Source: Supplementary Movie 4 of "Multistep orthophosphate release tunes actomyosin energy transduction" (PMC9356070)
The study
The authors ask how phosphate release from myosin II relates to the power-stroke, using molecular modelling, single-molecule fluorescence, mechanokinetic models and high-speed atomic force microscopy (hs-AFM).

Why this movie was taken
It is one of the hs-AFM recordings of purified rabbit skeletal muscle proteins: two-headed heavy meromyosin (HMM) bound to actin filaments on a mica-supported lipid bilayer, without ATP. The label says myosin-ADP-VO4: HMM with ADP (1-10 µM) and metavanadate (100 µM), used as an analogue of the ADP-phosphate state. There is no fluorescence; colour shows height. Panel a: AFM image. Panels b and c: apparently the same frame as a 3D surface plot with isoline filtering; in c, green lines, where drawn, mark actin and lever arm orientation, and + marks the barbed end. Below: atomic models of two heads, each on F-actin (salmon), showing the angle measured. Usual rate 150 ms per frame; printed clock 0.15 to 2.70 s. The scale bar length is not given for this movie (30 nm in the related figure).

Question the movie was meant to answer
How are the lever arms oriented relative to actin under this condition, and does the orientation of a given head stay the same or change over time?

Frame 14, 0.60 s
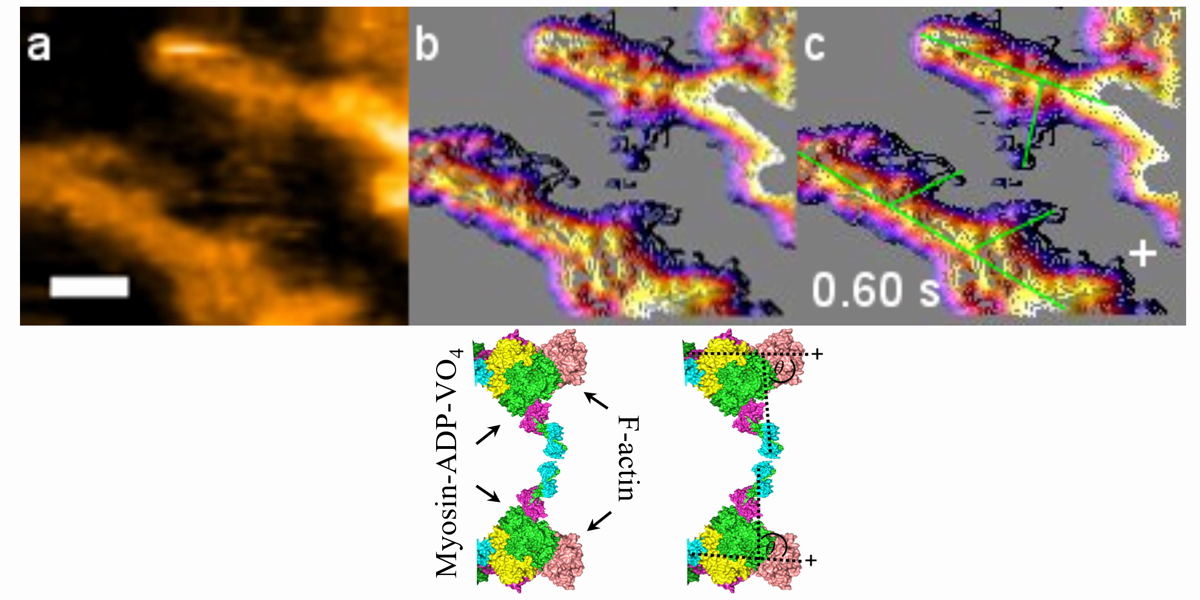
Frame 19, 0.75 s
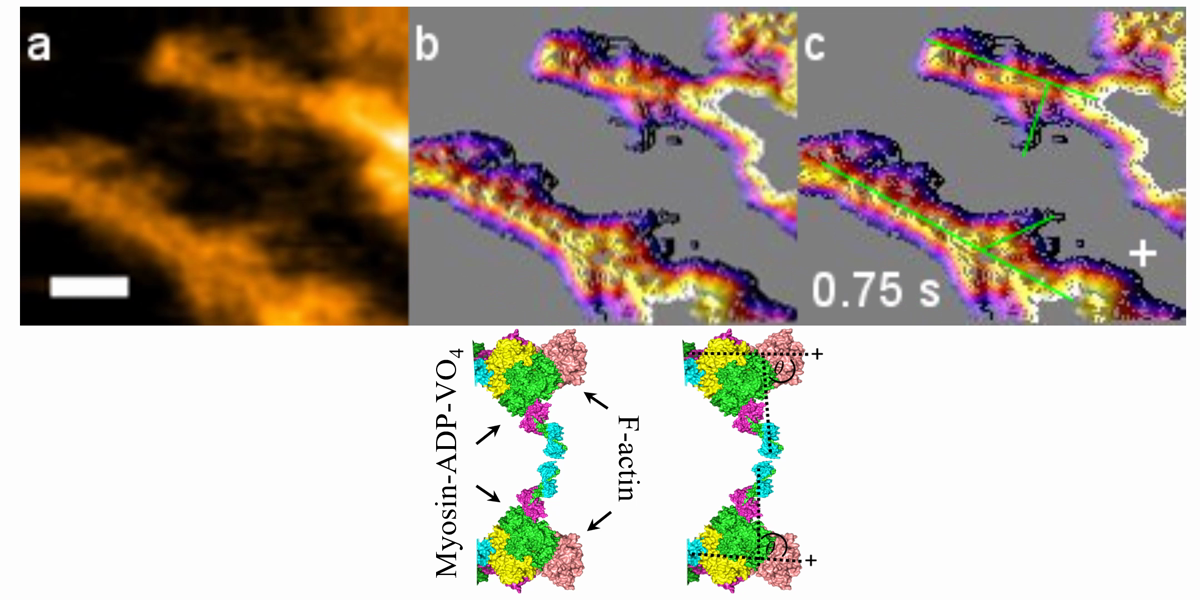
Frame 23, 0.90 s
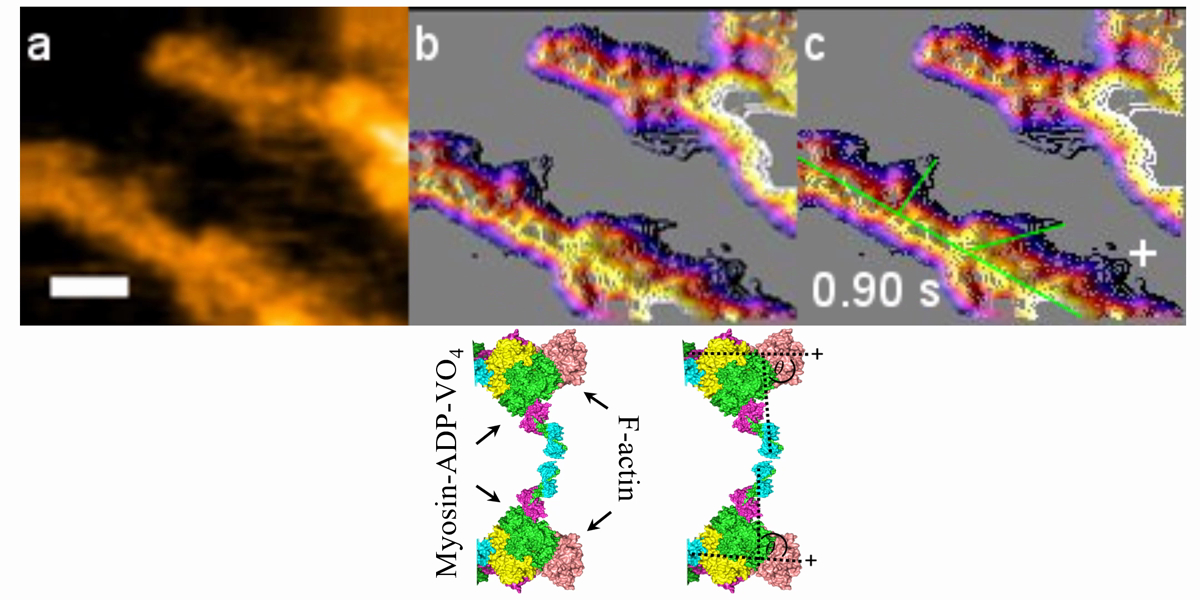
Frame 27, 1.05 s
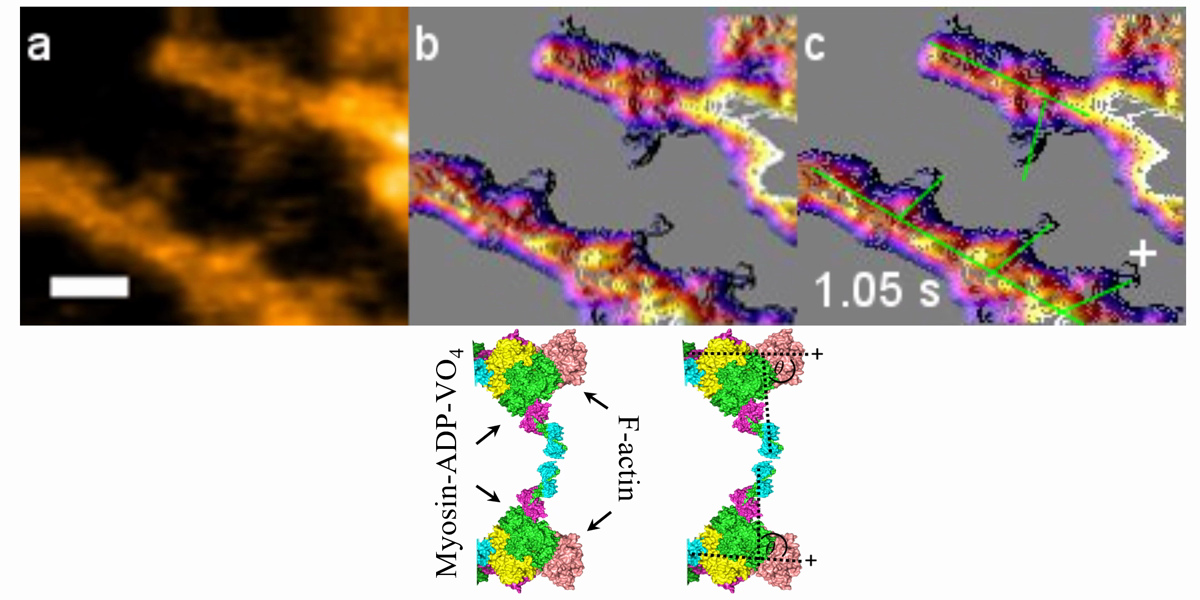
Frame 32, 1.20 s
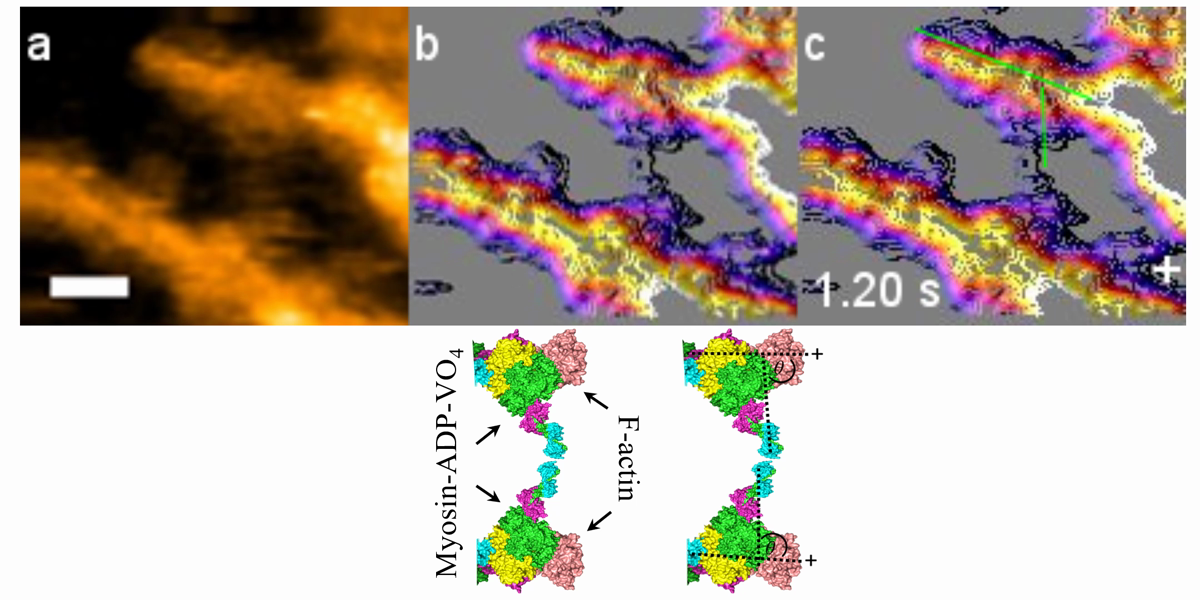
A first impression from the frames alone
Opposed levers on the two filaments point at each other, and their angles seem to change together, as if one HMM bridged both filaments. Seen: in most scans where both are traced (0.60, 0.75, 1.05, 1.35, 1.50, 1.65 s), the upper lever and the lower filament's middle lever end facing each other. Their tips are about a third of a scale-bar length apart at 1.35 s and up to about one length apart at 1.65 s. The large rise in the upper angle (about 65 to 115°) and the large rise in the lower angle (about 40 to 90°) occur in the same interval, 1.35 to 1.50 s; both then fall slightly at 1.65 s. Established: HMM has two heads joined at a head-tail junction, and the models below the images draw two heads on two actins with facing levers. Inference: if one HMM bridges the filaments, the two levers share a junction. Movement of that junction toward the pointed ends would open both angles at once, without any change in nucleotide state. The angles would then be strained and not independent, which changes how the spread should be read. My notes treated the levers separately and weighed bridging only from a thin surface link. Only about six paired scans exist, roots also shift, and the tracer may have favoured convergent lines.

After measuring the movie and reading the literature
Facing myosin arms: bridge known, shared swing unproven
In one movie, two facing myosin arms on neighbouring actin filaments are drawn opening together over six scans, but this leans on one step, was not seen in the four sister movies where it could be tested, and the bridging of two filaments by one molecule is the stated design of the experiment.

Skeletal HMM has two heads that meet at one junction. If each head holds a different actin filament, the junction could tie the two lever arms together. The reader saw two facing levers in Movie 4 that seemed to open together. No blind retracing was possible, and my untraced test of the raw panel was too weak to count either way.

The drawn lines behave as described in one pair over six scans: upper angles 64 to 114 degrees, lower-middle 38 to 87, r = 0.84, p = 0.022. The tips face each other 12 to 30 nm apart. The effect leans on one step, 1.35 to 1.50 s; leaving out either scan gives r about 0.7 and p of 0.10 or more, though the other four leave-outs keep p at 0.05 or below.

The geometry only weakly fits a moving junction. Tips are no closer than in shuffled scans (p = 0.92) and do not move together (r = -0.07). The drawn roots do, jumping 14 and 18 nm in the key step while the image shifts under 2 nm. A different choice of base on a blurred contour is the simplest reading; that is inference. Tip motion also contributes to the step.

The joint opening repeats in 0 of 4 testable movies. Movies 2, 5 and 7 give r = -0.79 from ten scans, though one two-scan pair rose together. Movie 3 gives 43 paired scans: tips move together (r = 0.45), yet angles are opposed overall (r = -0.53) and unrelated within epochs. Tip closeness there weakens to p = 0.060 after correcting for pair choice, but holds within each epoch. None of 38 six-scan runs reaches r = 0.84; however, 6 of 38 show tip correlation as low as Movie 4, so its missing tip co-motion is weak evidence. Only Movie 5 shares the vanadate condition.

Bridging itself is published: the legend, Fig. 6, Methods and Supplementary Figs 12 to 14 state or draw it. A reviewer raised the strain concern, and the authors compared one- and two-filament angles and tracked nucleotide-free heads. Supplementary Fig. 15 follows one lever only. I found no partner-against-partner angle plot. The nearest other paper opened, PMC13510625, reports strained lever differences within one cardiac HMM, static and on one filament.

Verdict: the facing geometry is expected and published; the joint swing is a fragile pattern in hand-drawn lines, its cause untested, and it does not replicate where it could be checked.

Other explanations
1) One HMM bridges this pair and junction motion opens both angles: about 15%. For: stated design; r = 0.84; both angles rise in the main step. Against: tips 12 to 30 nm apart, no closer than shuffled, tip r = -0.07, whereas Supplementary Fig. 13b models them meeting; not repeated. Six scans cannot exclude it. Bridging of this pair without measurable coupling is compatible with the leading explanation and rests on the authors' statement.
2) Heads rebind 2 to 3 actin subunits away, or neighbouring heads are traced in different scans: about 12%. For: root jumps of 14 to 18 nm, several heads on the lower filament. Against: both heads hopping at once is unlikely without ATP (established kinetics, not tested here).
3) Whole-image drift or shear: about 3%. Registration under 2 nm for this step; in-plane shear would move opposite-facing angles oppositely (inference).
4) True state changes in both heads coinciding by chance: about 5%; one step cannot tell.

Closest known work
PMC9356070 (source; opened with supplement and peer review file): same bridging geometry, and the reviewer raised the same strain concern; it does not test partner angles against each other.
PMC13510625 (opened in part): cryo-EM of cardiac HMM in rigor, both heads on one thin filament, lever arms diverging 25 to 45 degrees, read as asymmetric intramolecular strain. Same idea that two-headed attachment sets lever angles without a state change; differs in being static, one filament, rigor, cardiac.
PMC8054911 (not opened, search abstract): two conformations of the double head in skeletal sarcomeres; static.
The earlier HS-AFM study (ref. 50) was not found in the open collection. Left as new: only the untested question whether partner angles covary over time.

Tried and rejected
Image drift: too small for the key step. Fixed-axis untraced centroid, step r = 0.77: fell to 0.07 to 0.24 with axes fitted per scan. Per-scan untraced test: too insensitive to count. Density along the tip-to-tip line: not consistently above gap background. Movie 6: no opposing pair. Pixel period for true scan height: only a video-scaling period. Movie 3 closest-tip pairing favoured closeness (12 of 43 scans had a choice): redoing the choice in each shuffle gives 48.6 against 52.0 px, p = 0.060 overall, 0.003 and 0.024 within epochs, weaker than p = 0.002. In Movie 3 same-root scans (12) roots also covary (r = 0.59), so drift may add to tip co-motion; in the later epoch roots are opposed (r = -0.60).

